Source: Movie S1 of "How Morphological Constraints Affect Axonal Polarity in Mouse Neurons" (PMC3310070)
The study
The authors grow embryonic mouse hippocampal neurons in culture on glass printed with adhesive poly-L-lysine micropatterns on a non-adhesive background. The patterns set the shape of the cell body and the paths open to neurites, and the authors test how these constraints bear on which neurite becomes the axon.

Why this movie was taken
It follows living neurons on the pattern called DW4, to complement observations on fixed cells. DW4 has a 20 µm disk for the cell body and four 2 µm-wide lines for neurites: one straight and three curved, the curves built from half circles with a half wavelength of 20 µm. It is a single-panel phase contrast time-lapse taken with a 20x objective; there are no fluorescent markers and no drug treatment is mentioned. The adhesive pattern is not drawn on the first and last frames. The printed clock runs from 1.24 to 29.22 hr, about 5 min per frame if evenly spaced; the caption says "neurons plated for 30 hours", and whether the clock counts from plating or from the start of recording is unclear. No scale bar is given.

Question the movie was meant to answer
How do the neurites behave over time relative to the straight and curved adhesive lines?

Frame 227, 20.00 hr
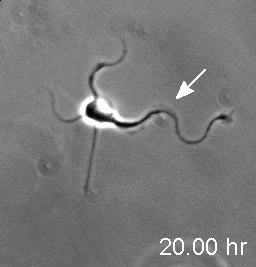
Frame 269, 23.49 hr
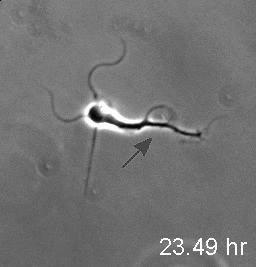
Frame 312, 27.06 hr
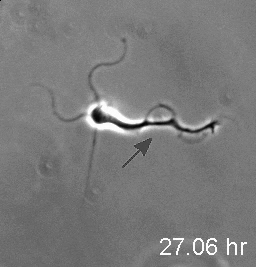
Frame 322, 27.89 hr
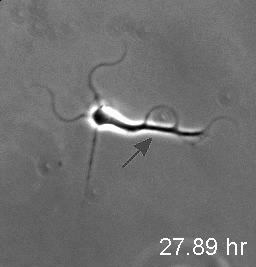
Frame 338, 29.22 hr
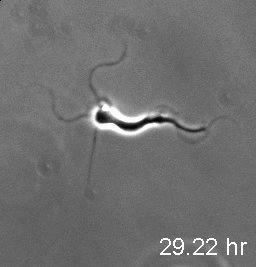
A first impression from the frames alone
A side strand follows the curved line while the main shaft takes the chord, forming a loop that breaks, reforms and is finally absorbed. Seen: after the shaft leaves the second bend, a thin spiky strand arches along the vacated line. It meets the shaft at the far end by about 23.58 hr (frames 269-270), loses the far leg (a spiky peak at frame 309), restores it (frame 312), then shortens to a peak (frame 328) and is gone by frame 335. As it shortens, the shaft rises toward the bend. The authors' dark arrow marks the loop, but its loss, repair and collapse are not explained by the background. Inference: tension (shaft) and adhesion (strand) separate into two parallel paths. The strand could be a collateral sprout that rejoins its own shaft, or an attached fibre that refills. Self-contact or self-fusion within one neurite would be unusual.

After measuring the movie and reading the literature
Neurite splits into a loop, then zips shut
In one filmed neuron, a growing nerve process that pulled off a curved sticky track left a thin strand on the track, and the gap between strand and process narrowed twice and reopened, then narrowed a third time and closed, with no break visible in most of the frames tested.

First the limits: this is one loop in one neuron, filmed every five minutes in phase contrast. Cause, composition and true merging of the strands are untested.

From about frame 227 the thick neurite no longer follows the second bend, but a faint band stays on the line. At 263-264 a gap opens between band and shaft, and by 270-274 there is a clean D-shaped loop: shaft as chord, thin strand on the line. Drift is negligible. That much of the observation is right.

'Breaks and reforms' is not supported at the frames named. At 309-312 the hole is still enclosed (ridge barrier 6.3-7.4), and its area grows smoothly from 203 to 301 px. When I erased the far leg in the pixels, the barrier at those frames fell to 1.6-2.8, so a real gap would have shown. The leg had slipped inward and moved back. An earlier narrowing at 275-279 was missed. At the end the hole shrinks from 315 to 23 px (326-333) while the shaft rises. Of three narrowings, two reopened and one closed.

Several measurements go against a simple story. Two earlier forms of the erasing test failed near the halo, and the working one was fully effective in 10 of 15 frames, not at 308, 327, 328, 330 or 331. The rim beats the highest control value in only 20 of 65 loop frames and the large-area control value in 57 of 65. At 276-277 a stub remains while an outer leg appears, so the leg may have been replaced once. Dark thickenings move on the strand, which argues against an inert fibre, but one track goes outward and one inward, and shaft movement precedes them. I do not claim that they drive closure.

The simplest account is lengthwise splitting: the shaft goes to the chord, adherent material stays on the line, and the two remain joined at both ends, so self-fusion of a sprout is not needed. A sprout that rejoins its shaft is not excluded.

The paper has the structure: Fig. 4B shows a fixed loop with microtubules in both paths, called complete unhooking. It mentions reversible unhooking but not the narrowing, reopening and closure of such a loop. Zipper-like loop collapse is known between separate olfactory axons. What is left as new is a single filmed case within one neurite. Membrane and microtubule labels at faster sampling would separate splitting from rejoining.

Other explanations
1. A sprout or growth-cone-like wave runs along the line and rejoins its shaft (about 0.25). For: spiky knob on the arch at 265-271 (11). Against: material is already on the line, and the darkest point does not advance steadily (117, 90, 114, 90, 93, 24, 30 degrees at 266-272; 27).
2. The far leg breaks and regrows at least once (about 0.25; may coexist with the others). For: 276-277 (stub plus new outer leg) and ambiguous 307. Against: a rim at 276 and 309-312 that a simulated cut removes (40).
3. Inert retraction fibre (below 0.05). Against: moving thickenings, spikes, respreading (11, 34).
4. Artefact (below 0.05). Drift at most 0.1 px (17); the round smudge is static inside the loop while the rim moves. Halo does raise the barrier near the shaft and weakened two of the three simulated-cut tests (34, 37).
5. Strand waves cause the narrowings (about 0.2, undecided). For: r = -0.52 between wave strength and shaft movement toward the arch. Against: best lag has the shaft moving one frame BEFORE the wave peak (31); a shortening strand darkens anyway; thickenings at 282-294 gave no large narrowing.

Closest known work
NEAREST: PMC3310070 (source, opened in passages): same loop, fixed, with composition, and reversible unhooking in general. Left over: the loop's time course (2 reopened narrowings, 1 closure).
PMC5478281 (opened in passages, 18, 33): axon shafts zipper and unzipper by tension and adhesion, and triangular loops gradually collapse. Differs: separate unbranched olfactory axons, not strands of one neurite on a curved line.
PMC5372798 (opened in passages, 19, 26): actin waves in hippocampal neurons on 2 µm stripes under phase contrast, possibly creating tension; no loop found.
PMC4805541 (opened in passages, 29): waves nearly all anterograde, 2-3 µm/min; the one clean track here is slower (~1 µm/min) and another goes the other way.
PMC8714070 (opened in passages, 28): lamellipodial branches collapse within hours; not rejoined loops.
PMC13578904 and PMC4699001 (search extracts only, 32, 13): actin contraction in tubes pulled from axons; earlier axon zippering. Leads only.

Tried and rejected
Brightness barrier: fails in obvious loops because of the halo (22). First ridge script: library error (23), rewritten (27). Simulated cuts by small discs (34; misplaced at 272 and 274) and by background-filled bands (37): did not remove the rim at 308-310 or 327-331, so they do not validate the test there; the filled-leg cut did in 10 of 15 frames (40). Wave-triggered narrowing: wrong order, post hoc and partly circular, not claimed (31). Anterograde travel as a rule: one clean track, one opposite, not claimed (34). Tip position against shaft depth: r = -0.10 (31). Searches for self-rejoining neurite loops: no direct match (15, 24).

